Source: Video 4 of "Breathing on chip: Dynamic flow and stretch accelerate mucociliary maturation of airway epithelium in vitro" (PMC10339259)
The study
The authors grow primary human bronchial epithelial cells either in a microfluidic chip, on a flexible porous membrane with medium flowing underneath, or on conventional static cell culture inserts. The cells differentiate at air-liquid interface (ALI), and the authors compare cell types, gene expression, ciliary beat and mucociliary clearance (transport of material along the surface by cilia).

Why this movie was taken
To view transport over the culture surface. Fluorescent 1 µm polystyrene beads (white) in PBS were added on top and filmed; the cells themselves are not labelled. Three panels, left to right: chip at day 14 of ALI, insert at day 14, insert at day 35. The day 14 chip and insert are from the same donor; the text does not say whether this chip also received airflow and stretch. The display is an accumulative time-lapse: bead positions add up over time to show trajectories. Clock in seconds, 0.00 to 8.65 s; the methods give 30 frames per second for recording. Scale bar 200 µm.

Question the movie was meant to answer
How do beads move over the surface of each of the three cultures, and over how much of the field?

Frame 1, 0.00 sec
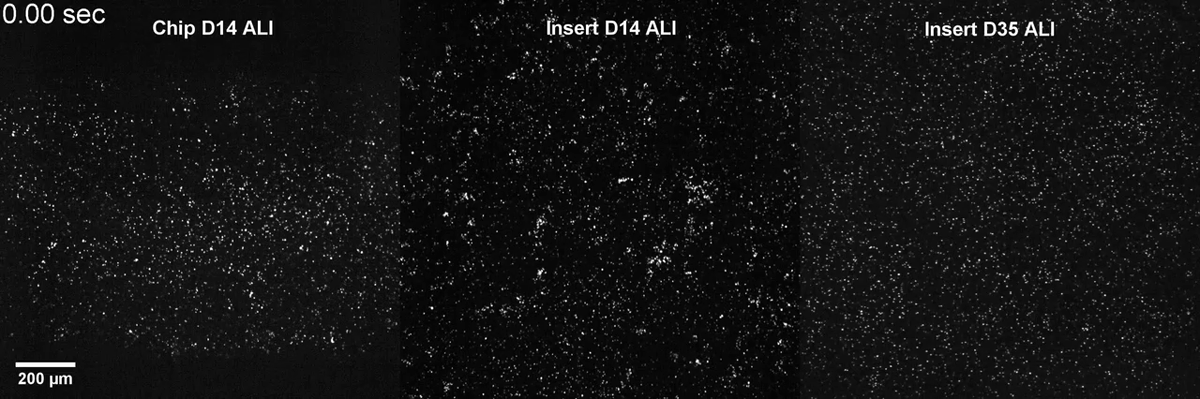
These are human bronchial epithelial cells differentiating at an air-liquid interface, and the beads are about to test whether their multiciliated cells can drive fluid across the surface. In a mature airway, basal cells maintain the layer, secretory cells supply mucus, and multiciliated cells carry hundreds of motile cilia that beat, typically several to over ten times per second, with a fast power stroke and a slower recovery stroke. Net transport needs enough ciliated cells, and their strokes must also be aligned between neighbours; otherwise the flow breaks into local swirls. In static inserts, ciliation commonly takes three to four weeks, so day 14 against day 35 tests maturation, and the day 14 chip tests whether its environment speeds this up.

The cells are unlabelled, so only the beads report on them. At time zero the beads are separate points with no accumulated paths, so ciliary activity cannot yet be judged in any culture. Beads in the chip occupy a band roughly 1 mm wide, probably the channel over the membrane. Those on the day 14 insert include clumps, perhaps caught on mucus or cells, while the day 35 insert is evenly seeded. Diffusion would move a free 1 µm bead only a few micrometres during the recording, so long tracks will mean flow, from cilia or from passive drift.

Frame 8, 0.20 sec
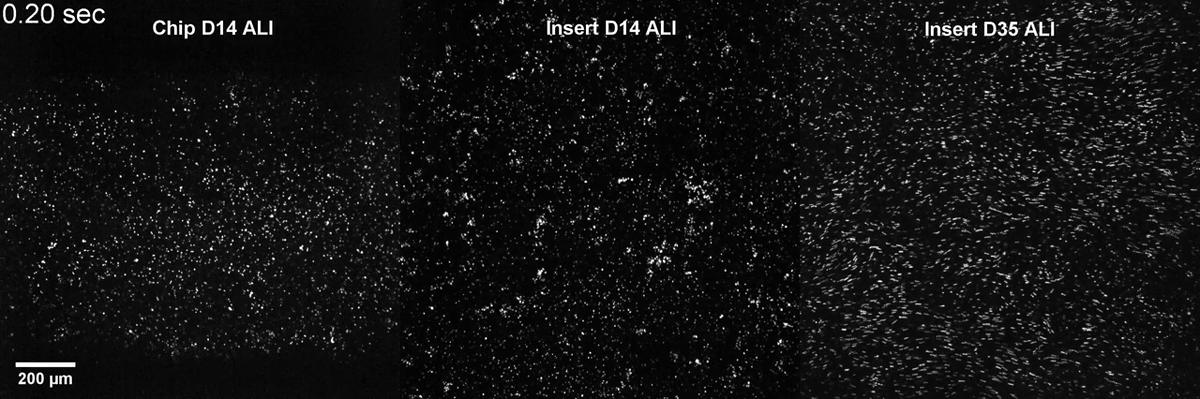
The day 35 insert epithelium is already carrying fluid across its surface: within 0.2 s most of its beads have drawn short tracks, roughly 10 µm longer than the bead spot itself, so typical speeds are about 50 µm/s and the fastest approach 100 µm/s. That is far beyond diffusion and, at typical beat rates, takes only one to a few ciliary strokes. All the tracks grow toward the same side of the field, nearly parallel over hundreds of micrometres, while their angle turns gradually and their length varies across the culture. This pattern suggests many multiciliated cells with locally aligned strokes, probably through planar cell polarity, whose small pushes add up to a shared flow. Passive drift of the added PBS could contribute, but would be expected to look more uniform.

The day 14 chip and insert beads remain points, clumps included, so any transport there is too slow to draw a track yet, below a few tens of µm/s. This interval is too short to call either culture inactive.

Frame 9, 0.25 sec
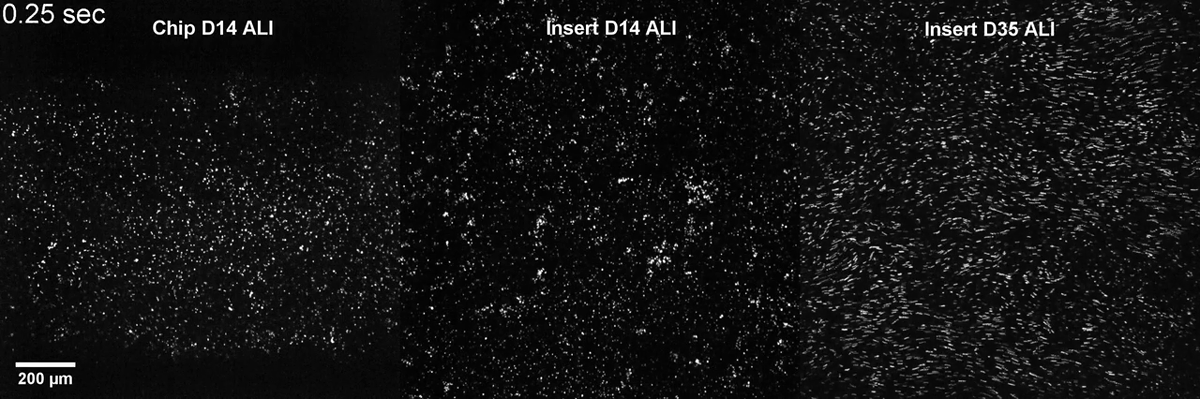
The day 35 insert epithelium keeps driving the same flow: its bead tracks lengthen slightly along the lines they had already drawn, with no visible turn or reversal. At typical beat rates, 0.05 s is only about half a ciliary cycle, so this continuity probably reflects many multiciliated cells beating out of phase, with the fluid averaging their strokes into steady motion. The interval is too short to prove that.

Transport is uneven within this culture. Some patches keep point-like beads beside regions of longer, parallel tracks, and a few small spots show tangled paths. The slow patches may lie over poorly ciliated or secretory cells, or hold beads farther from the cilia or stuck in mucus; the tangles may be beads jostled locally by cilia or crossing paths.

The day 14 chip and insert beads still draw no clear tracks, so neither culture yet shows comparable fast transport; slower flow remains possible.

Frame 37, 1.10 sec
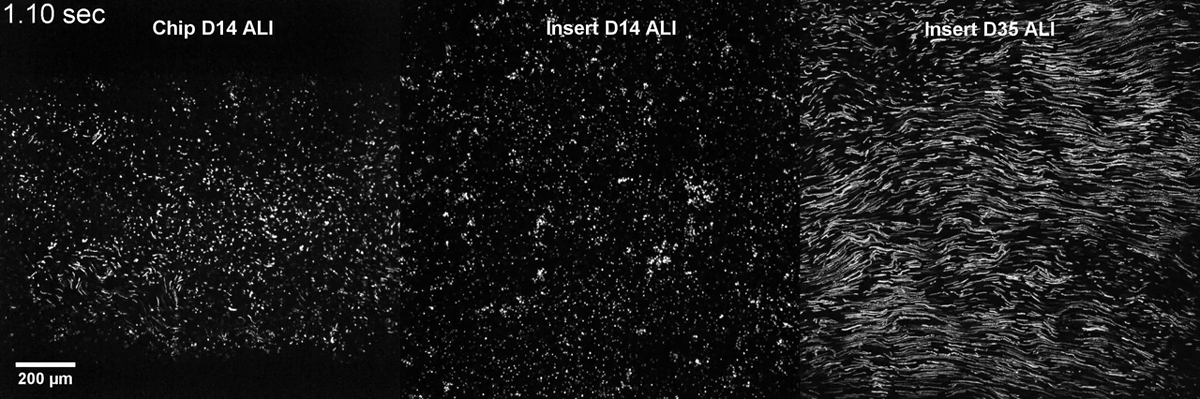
The day 14 chip epithelium now shows its first clear transport, strongest in a patch near one side of the channel. There, beads draw curved tracks of roughly 30-50 µm, at about 25-40 µm/s, running along the channel and then bending together toward the near margin over a few hundred micrometres. Mid-channel and toward one end, many beads have only begun to stretch into short dashes, at about 10 µm/s or less. Uniform drift of the PBS would not bend so locally, so this probably reflects a cluster of active multiciliated cells whose strokes are not yet aligned with the rest of the tissue, although the channel wall could also help turn the flow.

The day 35 insert keeps its flow at about 40-50 µm/s. Single beads have gone some 50 µm, and longer lines form where one bead's path meets the next, so tracks now cover most of the field. Neighbouring beads share the same bends, which suggests that local differences in ciliary density or stroke direction steer a common current.

The day 14 insert beads remain points, so this same-donor culture shows no comparable transport after 1.1 s; sparse cilia, weak coordination or beads held in mucus could each explain that.

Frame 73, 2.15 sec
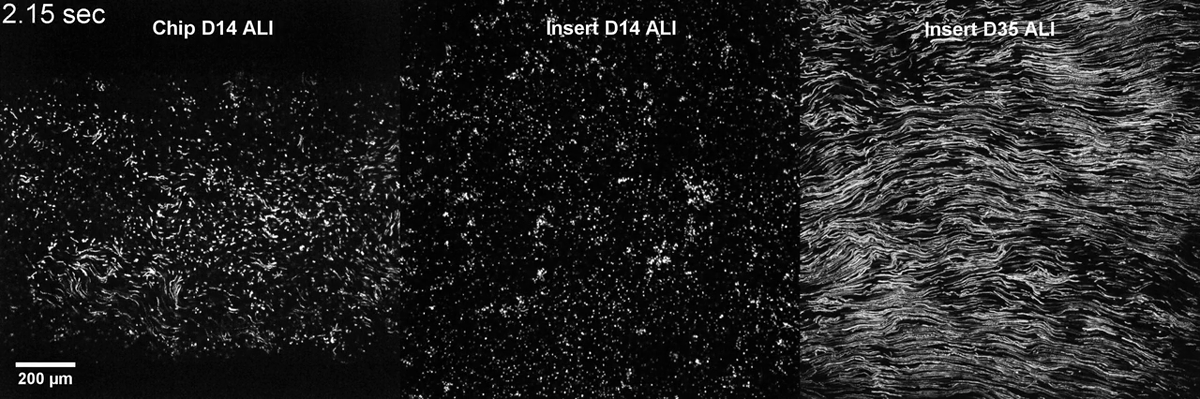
The day 14 chip epithelium is moving fluid over more of its surface than the first patch. Beads across much of the mid-channel, and toward one end of the field, have now drawn short tracks, roughly 15-30 µm in 2 s, or about 10 µm/s. The original patch remains faster and keeps its curved paths, and track angles differ from one region to the next, yet most of the clearest tracks advance toward the same end of the channel. This probably reflects ciliated clusters with only partly aligned strokes, although ciliary density could set the speed, and residual flow along the channel could add the shared bias.

The day 35 insert's tracks now join into nearly continuous streamlines, with bends staying in the same places as beads pass. Such fixed bends suggest steering by a stable map of stroke direction and ciliary density.

Most of the day 14 insert's beads and its clumps stay in place, limiting transport there to a few µm/s, but beads beside a few clumps and near one edge have started short paths. Some local transport is therefore present.

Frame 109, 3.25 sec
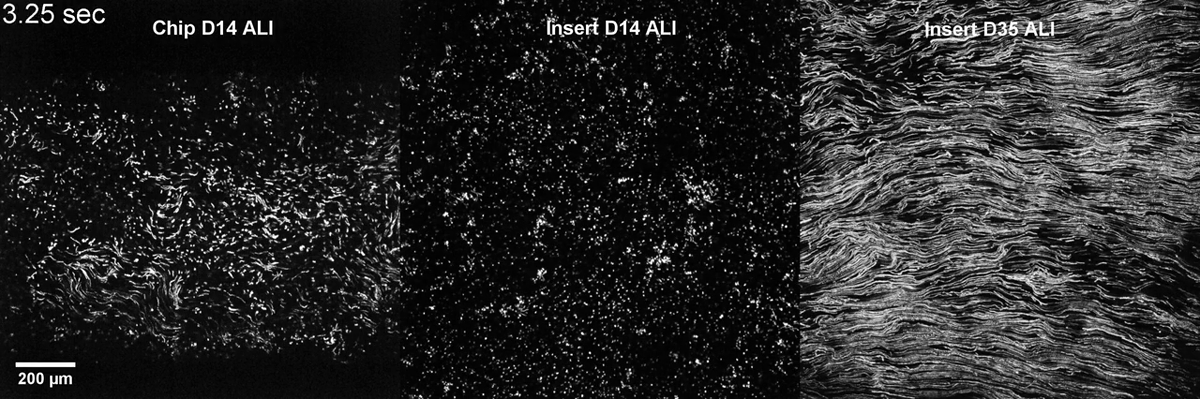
The day 14 chip epithelium keeps moving fluid as several local currents. Mid-channel tracks have lengthened to roughly 20-40 µm, consistent with about 10 µm/s, and more of them now show curvature. The faster patch still turns within its own few hundred micrometres, while beads along the opposite margin remain nearly point-like. Persistent regional directions and speeds argue against uniform PBS drift as the whole cause and probably reflect ciliated clusters that beat steadily but are only partly aligned.

The day 35 insert's streamlines fill in along the same bends, supporting a stable steering pattern. They part around one tangled spot that stays in place, perhaps a mucus clump or raised cells. Beads inside it still advance downstream, at about two thirds of the speed around it, which argues against a closed vortex. Remaining dark gaps lack passing beads, so they need not mean unciliated tissue.

The day 14 insert's clumps stay put, but short tails lengthen beside several of them, and loose beads between them have barely moved. Clumps that hold still beside moving beads are probably attached to mucus or cells.

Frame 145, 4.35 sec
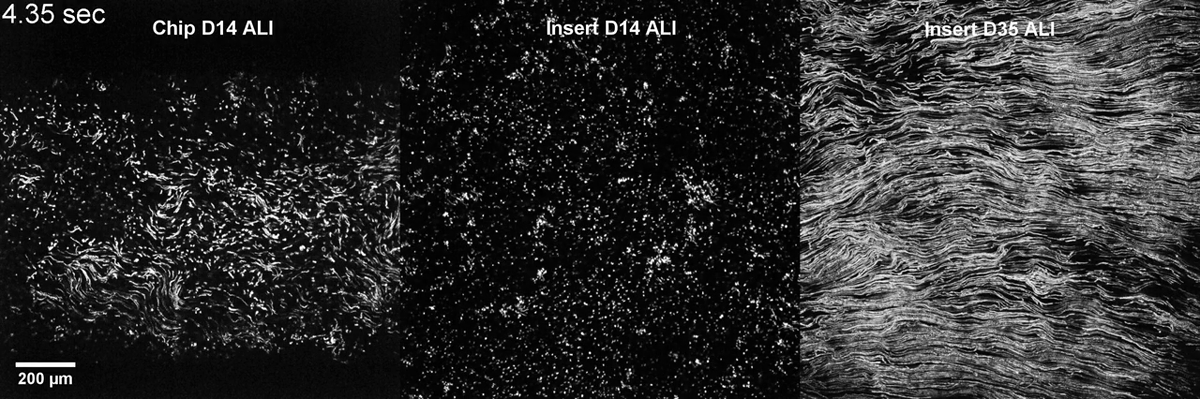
The day 35 insert epithelium keeps carrying fluid along one stable current: new beads fill gaps between existing streamlines without crossing them at new angles, and the bends and the tangled spot stay put. At about 40-50 µm/s a bead would have travelled some 200 µm, far beyond a single cell, so many ciliated cells probably hand it on in sequence. Its paths now overlap too much for their length to measure speed.

The day 14 chip epithelium still moves fluid as separate local currents, and it adds new track at nearly the rate of the second before. In the curved patch, successive beads have followed one another into bent lines more than 100 µm long, so the cells beneath keep pushing along the same route. Local ciliary activity therefore seems to have outpaced tissue-wide alignment.

The day 14 insert now shows slow movement of its own: many loose beads between the clumps are stretching into short, nearly parallel streaks, at about 1-2 µm/s, while the clumps hold still. Weak ciliary pumping or slow drift of the PBS could cause this.

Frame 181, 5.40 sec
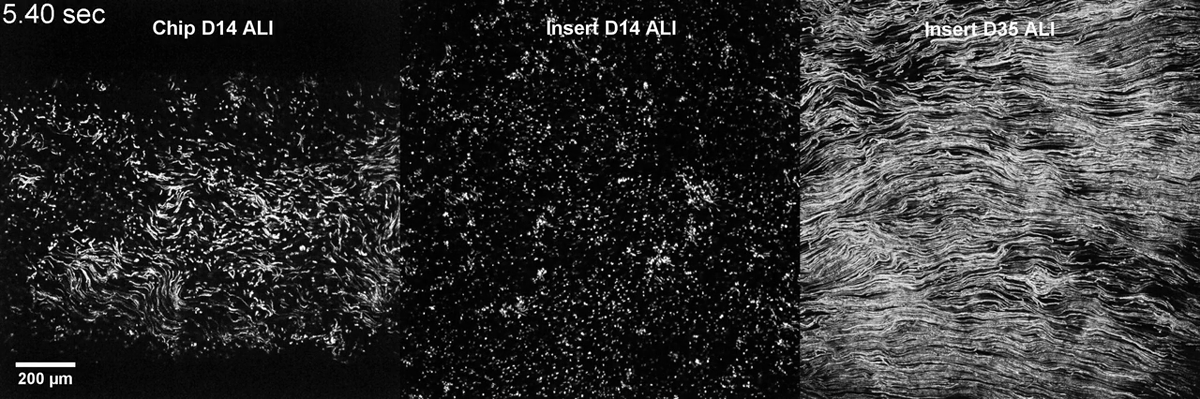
The three epithelia keep their separate behaviours. In the day 35 insert, beads still enter narrow gaps and follow the bends of older tracks. Because the display keeps every old path, only these new tracks show that the current is still running and still steered the same way. At typical beat rates, 5 s spans tens of ciliary cycles, so this probably reflects sustained beating with stable stroke directions. Some gaps persist, perhaps because the current routes beads around them.

The day 14 chip's tracks keep lengthening at close to their earlier speeds, typically 5-10 µm/s and about 25 µm/s for the clearest ones, so its cilia have probably not slowed. The local currents stay distinct, as expected if alignment between ciliated clusters takes much longer than seconds. In other human bronchial cultures, mucus flow turned beat directions by at most 35-40° in a day (PMC7242329).

The day 14 insert's loose beads lengthen their parallel streaks at 1-2 µm/s, and a few beads near one edge and beside clumps move several times faster. Its transport is slow and patchy rather than absent.

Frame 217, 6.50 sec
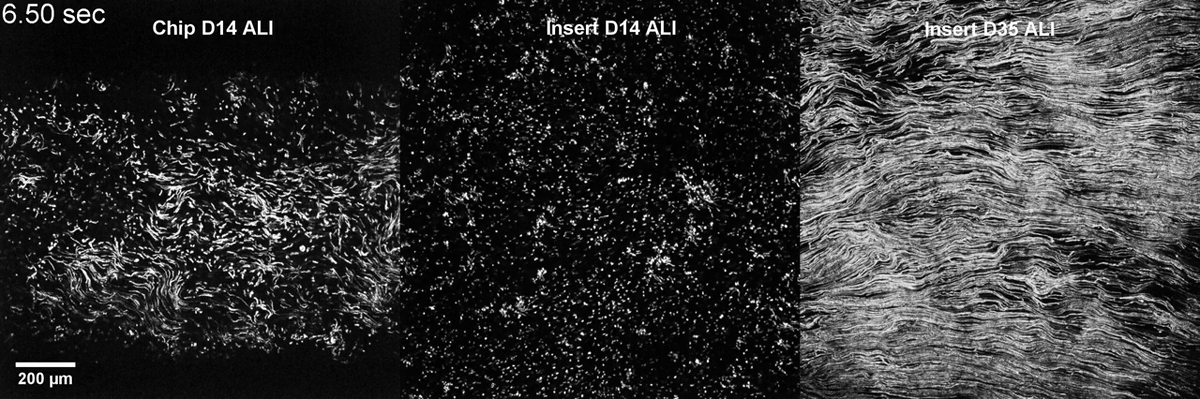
The three epithelia show no new behaviour over this second. In the day 35 insert, a few more paths thicken the existing streamlines, and the bends, the tangled spot and the larger gaps keep their places. At this scale viscosity dominates and fluid has almost no inertia, so flow follows the ciliary forces almost at once. If the current turned, new paths should cross the old ones, and none clearly do. Stroke directions therefore probably stay fixed, with later beads following lanes already drawn, which would also explain why coverage is levelling off without transport slowing.

The day 14 chip's local currents stay separate and keep running: its tracks grow and new ones appear almost as fast as in the second before. Because its beads are slow and its lanes less crowded than on the day 35 insert, much of this movement still reaches fresh surface.

The day 14 insert's loose beads extend their short parallel streaks while the clumps stay put, so surface fluid there probably still creeps along at 1-2 µm/s.

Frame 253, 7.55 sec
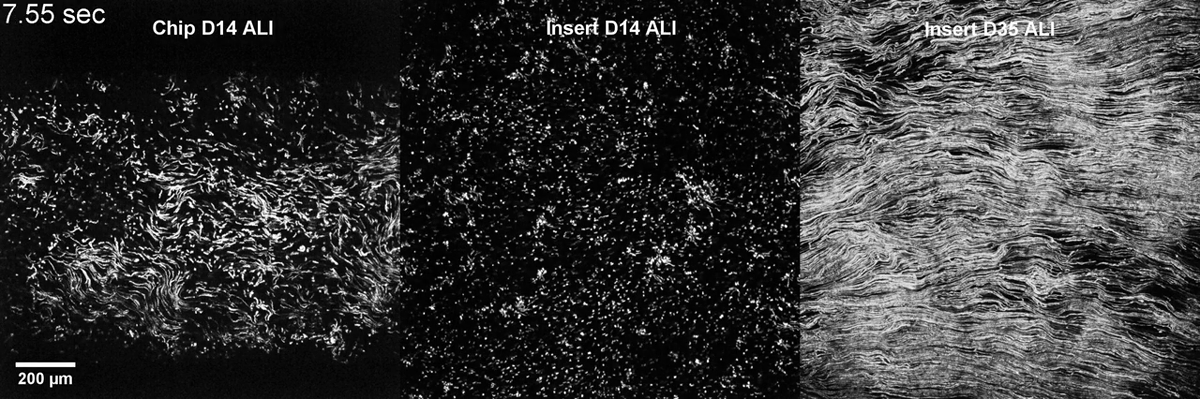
The day 35 epithelium apparently keeps its cilia driving the same current, since the few paths added over this second thicken existing lanes and fill slim gaps without new angles. The larger gaps and the tangled spot persist, as expected if the map of stroke directions is fixed on this timescale.

The growing ends of the tracks also give the sense of transport, which finished paths cannot. New stretches still advance toward the same side as at the start, and local direction has shifted by only a few degrees, so the current has neither turned nor reversed. That fits mammalian airway cilia, which are not known to reverse their power stroke.

The day 14 chip's local currents stay separate but still lengthen, with the clearest beads near 25 µm/s and most below 10 µm/s, so ciliary pushing probably continues. The day 14 insert's loose beads creep on in parallel at 1-2 µm/s, some thirtyfold slower than the day 35 flow, apart from faster paths near one edge.

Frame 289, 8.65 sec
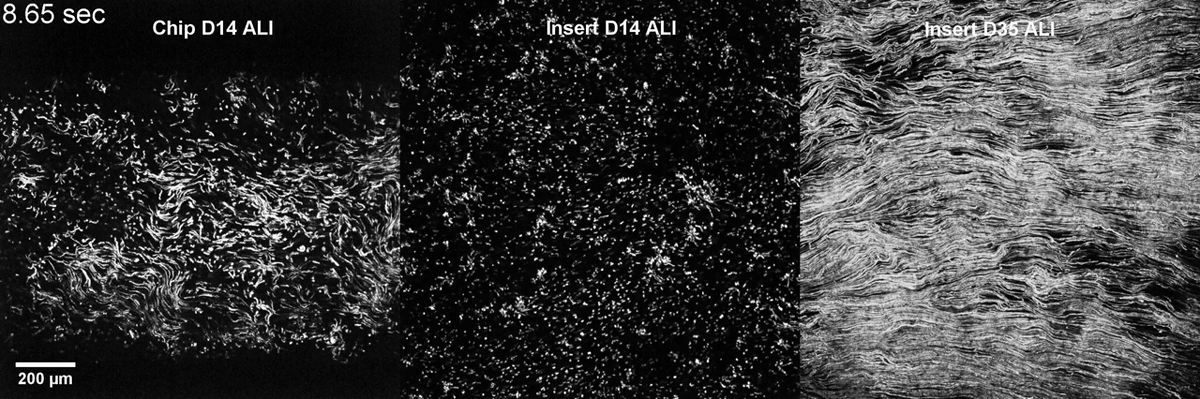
The three epithelia finish as they began to separate, with no new behaviour in this last second. In the day 35 insert, a few more paths fill slim gaps along the same bends, so its ciliated cells probably still drive one steady, largely aligned current, which has now swept nearly the whole field.

The day 14 chip's tracks are still growing. They cover most of the channel but thin out toward one margin and part of one end, and they still curve locally while mostly advancing toward one end of the channel. This epithelium probably has working ciliated clusters with partly aligned strokes, giving slow, uneven net clearance.

The same-donor day 14 insert ends with short, nearly parallel streaks of about 10-15 µm across much of its field, some longer tracks near one edge and beside clumps, and clumps that never moved. Its fluid creeps at 1-2 µm/s. The chip's faster transport fits earlier ciliated-cell maturation, but one field per culture cannot prove it: mucus could hide beating on the insert, and residual medium flow could add to the chip's.

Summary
Motile cilia on airway epithelium push surface fluid, and the unlabelled cells reveal this only through the beads. Many ciliated cells with aligned strokes give a shared current; active but poorly aligned clusters give local flows.

By 0.20 s the day 35 insert was already drawing near-parallel tracks at about 50 µm/s, the fastest near 100 µm/s, all in one sense. By 2.15 s these joined into streamlines, and until 8.65 s later beads followed the same bends, so stroke directions probably stayed fixed.

The day 14 chip showed a curved patch at 1.10 s, at about 25-40 µm/s. Slower transport, about 10 µm/s, spread over the mid-channel by 2.15 s. These currents stayed distinct and kept running to the end at nearly the same speeds, with most clear tracks advancing toward one end of the channel. This fits working ciliated clusters that are only partly aligned.

The same-donor day 14 insert moved least. Its clumps stayed put, while from about 4 s loose beads drew short parallel streaks at 1-2 µm/s and a few, near one edge and beside clumps, went several times faster. Its ciliated cells may be sparse or poorly coordinated, mucus may hold the beads, and PBS drift may explain the slow creep.

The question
The movie answers how beads move clearly for these three fields, but only partly explains why. On the day 35 insert, beads travel along one broad, gently bending current that covers most of the field by 1.10 s and nearly all by 8.65 s, leaving a few gaps. On the day 14 chip, beads follow shorter, often curved paths over most of the channel, sparse toward one margin and part of one end, with slow net movement along the channel. On the day 14 insert, beads creep 10-15 µm over much of the field, with a few longer local tracks (compare 0.00 and 8.65 s). The order, day 35 insert, then chip, then day 14 insert, agrees with the authors' reading that the chip matures faster. Cilia are not visible, residual flow cannot be excluded, and one field per culture cannot establish a device effect.

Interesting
1. Beating and transport may mature separately. The paper's beat recording (Video 3) shows cilia beating on both a chip and an insert of one donor at day 14, near 8 Hz on the insert and with no obvious difference, yet here the insert carries beads several times more slowly. Ciliated-cell density, alignment or mucus may therefore limit it more than beat rate. Moderately sure, since the two movies need not show the same cultures. Test: map beating, basal-foot orientation and bead flow in the same fields over days, and repeat after stopping ciliary beating.

2. The day 35 current shares one main axis and sense across about 1.3 mm, without any imposed direction mentioned for this insert. Ciliated cells may align over long distances, or this field may be one arc of a circulation around the insert. In other washed human bronchial cultures, 1 µm beads followed circular flows that could span the whole chamber, and their size grew with ciliated-cell density (PMC5799192). Sure of the axis, unsure of its origin. Test: track beads across whole inserts and stain planar polarity proteins such as VANGL1.

3. Streamlines part around a persistent tangled spot on the day 35 insert, visible from about 1 s to the end. Beads inside it still move downstream, more slowly than around it, so anchored mucus or raised cells seem likelier than a vortex. Fairly sure it persists, unsure what it is. Test: stain MUC5AC, MUC5B and cilia there, and refilm after washing off mucus.

